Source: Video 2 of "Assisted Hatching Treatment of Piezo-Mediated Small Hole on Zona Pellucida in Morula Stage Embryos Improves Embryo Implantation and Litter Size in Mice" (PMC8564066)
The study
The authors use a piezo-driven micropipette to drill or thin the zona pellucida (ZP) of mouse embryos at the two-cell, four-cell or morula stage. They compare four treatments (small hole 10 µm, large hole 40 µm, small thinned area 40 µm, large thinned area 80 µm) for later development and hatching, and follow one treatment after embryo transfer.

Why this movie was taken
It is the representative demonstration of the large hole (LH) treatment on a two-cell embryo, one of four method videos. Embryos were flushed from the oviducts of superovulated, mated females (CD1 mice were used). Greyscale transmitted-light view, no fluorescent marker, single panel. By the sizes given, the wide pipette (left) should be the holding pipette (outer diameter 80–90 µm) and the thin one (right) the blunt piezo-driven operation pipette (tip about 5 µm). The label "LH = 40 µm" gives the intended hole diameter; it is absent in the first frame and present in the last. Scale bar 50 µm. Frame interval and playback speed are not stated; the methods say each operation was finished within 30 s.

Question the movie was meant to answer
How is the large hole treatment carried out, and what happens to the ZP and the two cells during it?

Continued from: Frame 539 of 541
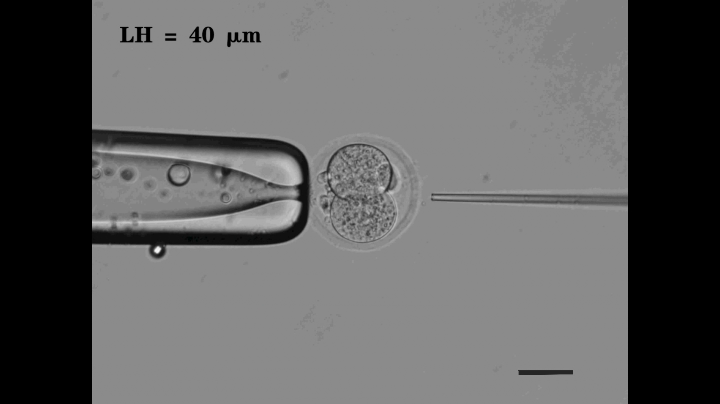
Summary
The zona pellucida, a crosslinked glycoprotein coat, encloses two weakly adherent blastomeres. Perivitelline fluid separates it from the cells on the side being drilled. The holding pipette steadies the embryo while the operation pipette works through the coat in a row of narrow passes. Only frame numbers are available for timing.

The zona is intact in frame 1 and first touched by about frame 27. The tip then makes seven inward passes, deepest at about frames 93–113, 171–181, 232–237, 284–290, 337–346, 395–403 and 482–490. They step from the level near the lens-shaped body, probably a polar body, toward the middle of the second blastomere. Each reaches about the inner surface of the coat, roughly 10 µm below its outer edge. From frame 126 a faint pale slot marks the first site. With each pass the pale stretch lengthens, to about 8, 12, 21, 28, 34, 37 and 39 µm, and it lasts to the end. The tip then moves back beside the row without touching it (frames 499–539). The coat neither dents nor gapes, and both blastomeres keep smooth membranes, granular cytoplasm and their furrow.

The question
The movie answers most of it. The treatment is carried out by repeated advance, withdrawal and sideways steps, seen in frames 157, 267 and 453, whose contact sites move along the coat. The pale stretch at the end, about 39 µm, matches the intended 40 µm. Every pass goes about as deep as in the small-hole movie, whereas the tip stays within the outer 2 µm or so in the two thinning movies, so cutting through the full thickness is likely. It is not proven: the pale marks are faint, similar faint marks appear after thinning, and a tip lying above or below the equator could look deep. Piezo pulses are not visible, and joining of the slots is inferred. Comparing frames 1 and 539, the two cells show no immediate lysis or shape change. Slower damage, later development and hatching cannot be judged.

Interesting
First, the cut zona did not gape after seven passes. Its mesh may hold little stored tension, intact coat may remain above and below the cuts, or thin strands may remain between them, most likely at the widest spacing, about 7.5 µm between the third and fourth tracks. I am confident of the pale stretch and the lack of gaping, but not of the reason. Confocal imaging of lectin-stained zonae, or a gentle pressure test, could tell.

Second, the coat barely deformed: beside the tip its edge moved by no more than about 1 µm during the second to seventh passes, so its matrix probably fractures locally. I am moderately confident. Repeating passes with piezo off, while measuring dent depth, would test this.

Third, small bodies appeared and moved in the perivitelline space behind the cuts, from about frame 118 onward. They may be zona fragments pushed inward, but similar specks appear in the small-area thinning movie, where the tip stays shallow, so vibration may simply stir debris already there. The particle outside the coat is a different matter: it was beside the pipette shaft before the first cut, so it is probably not zona. Labelled zona protein would identify the fragments, and entry of a fluorescent tracer too large to cross intact zona would reveal a true opening.

